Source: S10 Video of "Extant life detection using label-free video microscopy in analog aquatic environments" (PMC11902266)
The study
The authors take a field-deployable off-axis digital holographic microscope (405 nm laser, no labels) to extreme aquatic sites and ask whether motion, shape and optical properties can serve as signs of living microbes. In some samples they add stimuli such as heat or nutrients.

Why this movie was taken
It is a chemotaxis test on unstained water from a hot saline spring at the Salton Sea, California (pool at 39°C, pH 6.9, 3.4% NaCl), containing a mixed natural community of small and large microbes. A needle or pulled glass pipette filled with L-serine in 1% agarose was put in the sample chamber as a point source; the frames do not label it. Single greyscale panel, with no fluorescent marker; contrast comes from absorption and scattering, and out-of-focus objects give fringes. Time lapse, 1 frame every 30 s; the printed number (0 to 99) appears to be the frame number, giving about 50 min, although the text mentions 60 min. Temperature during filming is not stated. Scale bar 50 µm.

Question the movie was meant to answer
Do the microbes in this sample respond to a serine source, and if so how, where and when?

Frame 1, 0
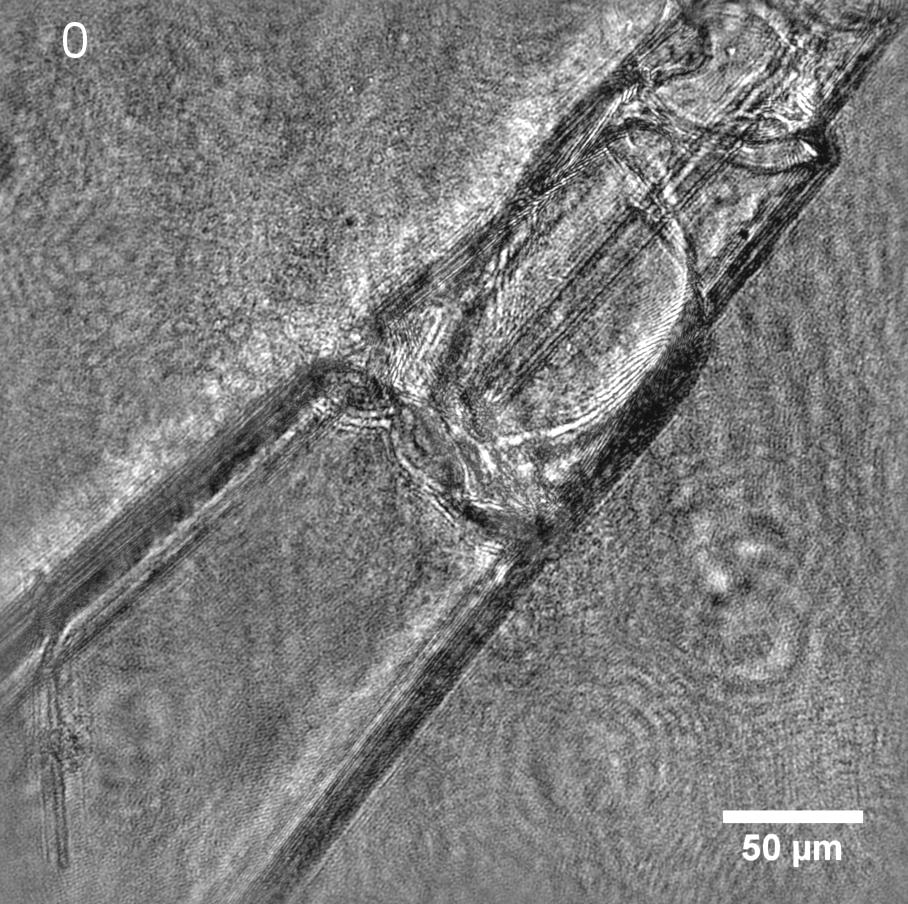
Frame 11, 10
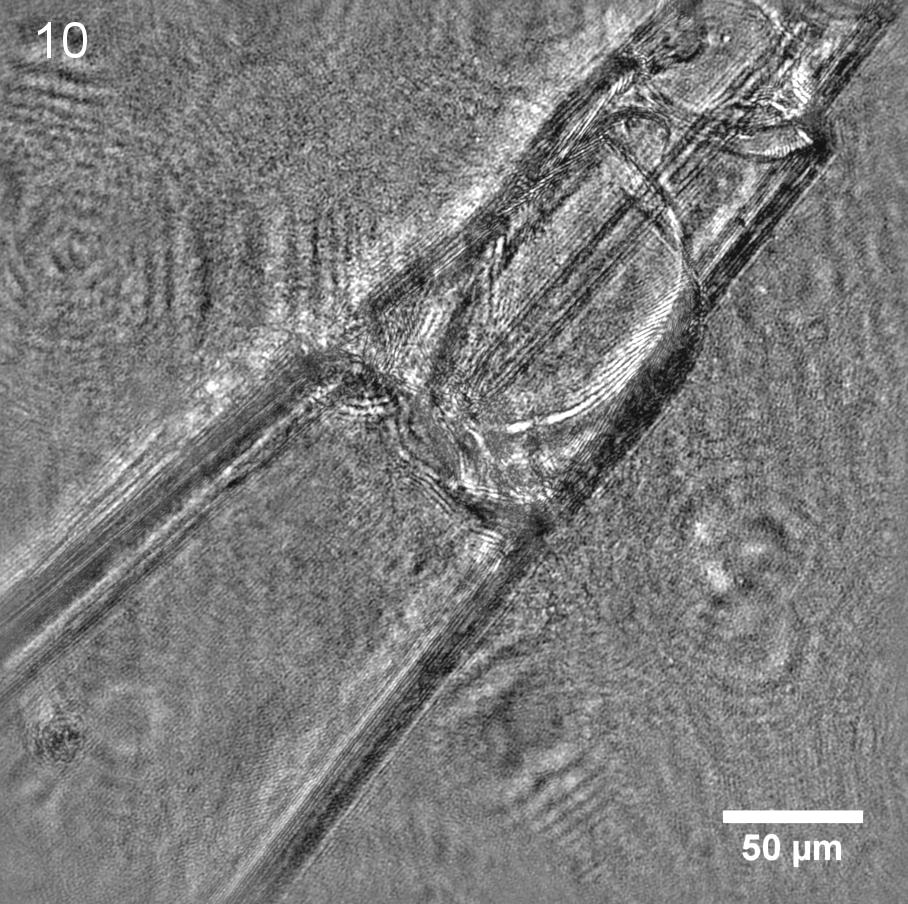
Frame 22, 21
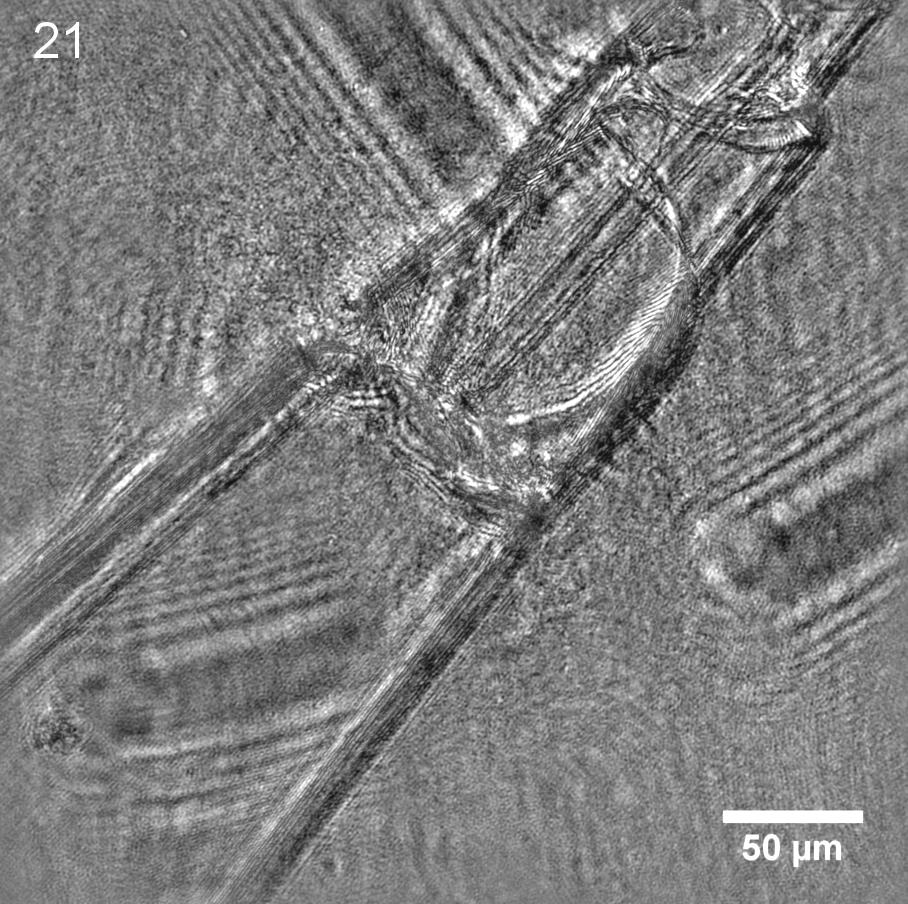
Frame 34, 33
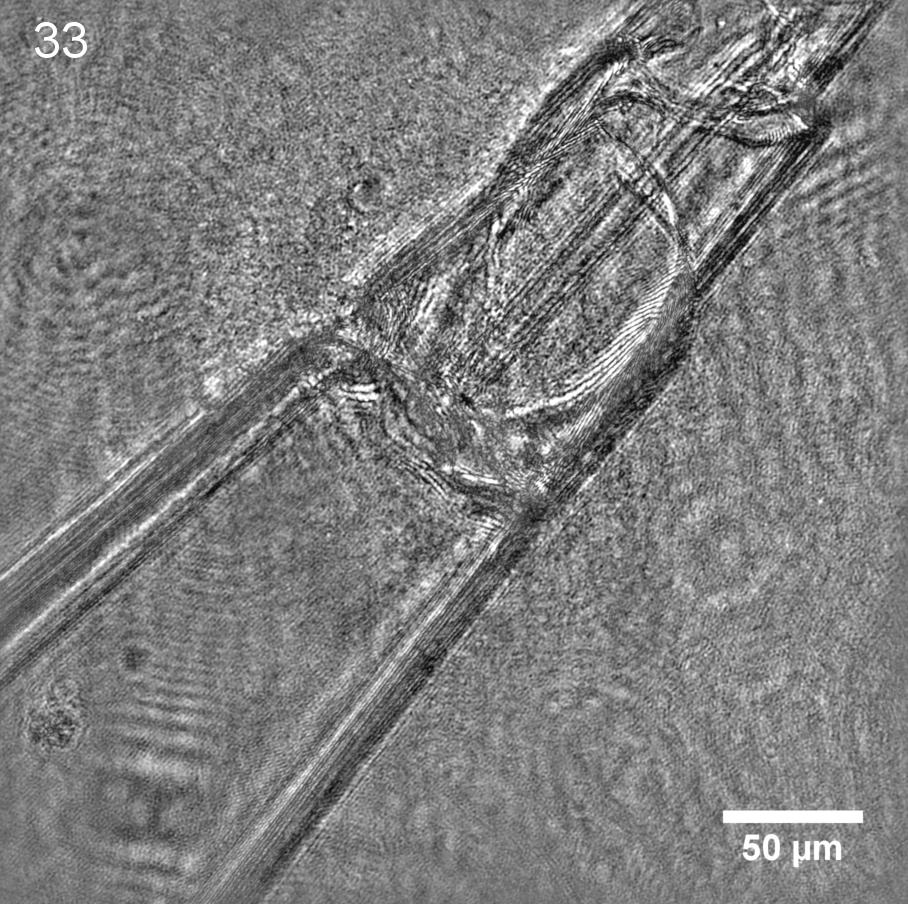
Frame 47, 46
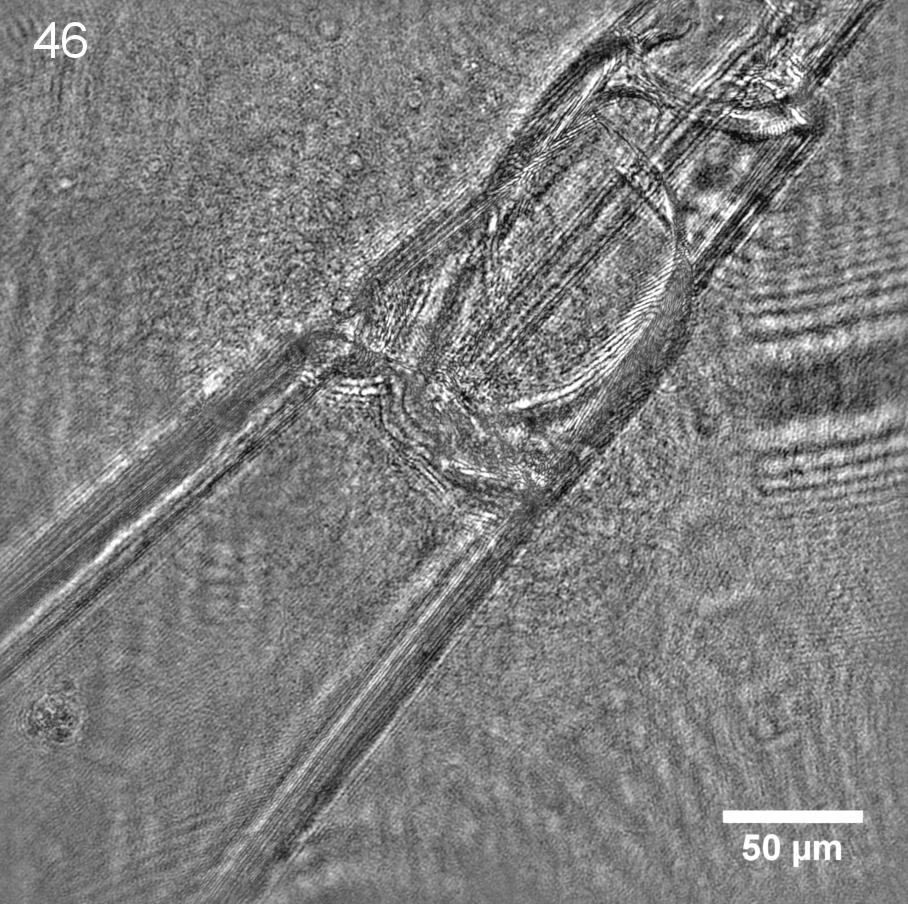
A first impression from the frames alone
Small cells hold a loose, steady cloud around the probable serine outlet for about 50 minutes, without forming a tight layer at the glass. Seen: coarse, changing grain surrounds the junction from the first frames. It persists when no long body is near (e.g. frames 32-34, 66-68, 88-91), is weak along the shank walls and never collapses onto the glass. Earlier notes measured a fall to about half some 65 µm out and an early rise of about 10-15%. Known: passive bacteria-sized particles released once would spread, whereas chemotactic swimmers can hold a steady cloud by constant exchange. Inference: small spring microbes swim with a bias toward serine. The open, non-wall-hugging shape could mean a shallow gradient, receptor saturation, or avoidance of oxygen-poor water at the source. Leakage of agarose particles or slowing near glass is not excluded.

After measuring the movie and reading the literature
Fine cloud persists around a serine pipette
In one movie, a restless haze of tiny particles, probably living spring microbes, is already around the serine-filled glass tip when filming starts and stays about 50 minutes without visibly spreading; the paper already reports this cloud as attraction to serine, and no shown control proves it.

What cannot be tested comes first. This is one movie at 30 s intervals. There is no blank gel, no killed cells, no frame before insertion and no tracks. That the grain is cells, that they swim, and that serine draws them are all inferences.

What is seen is solid. Outside the junction of shank and bulb, changing fine grain is about ten times background in 10 of 10 time windows. It falls to about half 60-80 µm out and is weak along the shank. It loses nearly all correlation in 30 s while glass keeps most of its own, so it is not fixed speckle. Three of three Salton Sea movies without a pipette lack such a spot. Against a perfect anchor, the cloud follows the drifting pipette vertically but not horizontally.

"Steady" needs a qualifier. The fitted width stays 51-61 µm in 7 of 7 windows. Grain near the glass rises about 15%; the outer zone thins, though not significantly after background subtraction; the middle zone has no trend. Inner-to-outer contrast rises in 4 of 4 sectors on the upper side, clearly in 3; no lower sector could be tested, and the lower patch is flat in camera-fixed boxes. "No tight layer at the glass" cannot be judged, because the glass edge hides the last few micrometres. Readings built on that gap have no support.

Slow swimmers biased toward serine remain the best explanation, at about 60%. A single release of free bacterium-sized particles should have spread visibly (calculation). The authors say glucose and ammonium chloride drew no response, without data. But slow particles, or cells caught in leaked gel, would scramble the grain without spreading. The paper's stained image of this water shows many small bodies with little stain. The gel was less salty than the water. Published work shows non-motile mutants can form false zones around plugs.

The source paper already states the main result in text, figure, table and legend. One caution: the figure's later panel overlays a maximum over the whole recording. Ten-frame projections are nearly equal early and late (31.1 and 32.0), while all frames together give 52.3, so the figure probably overstates a modest rise.

New here are only a time course, the lack of broadening and a slight, one-sided tightening. Blank and serine tips filmed at video rate from before insertion would decide the cause.

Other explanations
1) Leaked gel, debris, or cells trapped in extruded gel: about 20%. For: present in frame 1; slow particles (D 0.02-0.1 µm²/s) would move 1-2.5 µm in 30 s and scramble the grain, yet widen sigma only to 56-59 µm (calculated), which the fit could not exclude; S8 Fig A shows many weakly stained small bodies. Against: near grain rises while outer grain falls; glucose/NH4Cl negatives reported, not shown.

2) Response or trapping not due to serine (0.9% saline gel in 3.4% NaCl water, oxygen, shelter, slowing near glass): about 12%. For: the salt step is in the methods. Against: weak along the shank; same negatives; a low-salt agarose tip caused no aggregation in cryopeg brine, a different sample.

3) Growth in place: about 3%. Cloud is there from the start and changes little.

4) Optical origin (beam profile, scatter, scaling): about 5%. For: horizontal centre does not follow the drift. Against: absent in 3 of 3 needle-free movies; grain decorrelates while glass does not; background falls while near grain rises.

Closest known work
PMC11902266 (source, opened): nearest. Same movie, cloud and chemotaxis reading. Left as new: only the time course, the lack of broadening, and modest sharpening on the upper side.
PMC4728210 (opened, passages): same group's method; serine gradients gave directed motion in Greenland brine, with about 1 µm/s movers after serine. Other site; tracks, not a persistent cloud.
PMC7960630 (opened, passages): model of chemotactic bacteria reaching a steady profile in a fixed gradient. Same principle; theory.
PMC2857857 (opened, passages): non-motile and non-chemotactic mutants of two species form false zones around chemical plugs. Key caution; different assay.
PMC11666058, PMC13763866 (search listings, not opened): marine bacteria clustering at plumes and patches.

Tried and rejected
Beam hot spot: absent in 3 of 3 movies. Static speckle: rejected. One-off release of freely diffusing 1 µm particles: disfavoured; slow particles not excluded. First global drift estimate disagreed with direct phase correlation, replaced by landmarks. Centroid test with a moving mask was ambiguous. Tightening rechecked with camera-fixed boxes (the inner box also gets nearer the moving pipette) and by sector without the first 10 frames: kept, but only for the upper side. The earlier "about 1.5-fold overall" wording was narrowed to this. Near-wall gap: could not be judged.

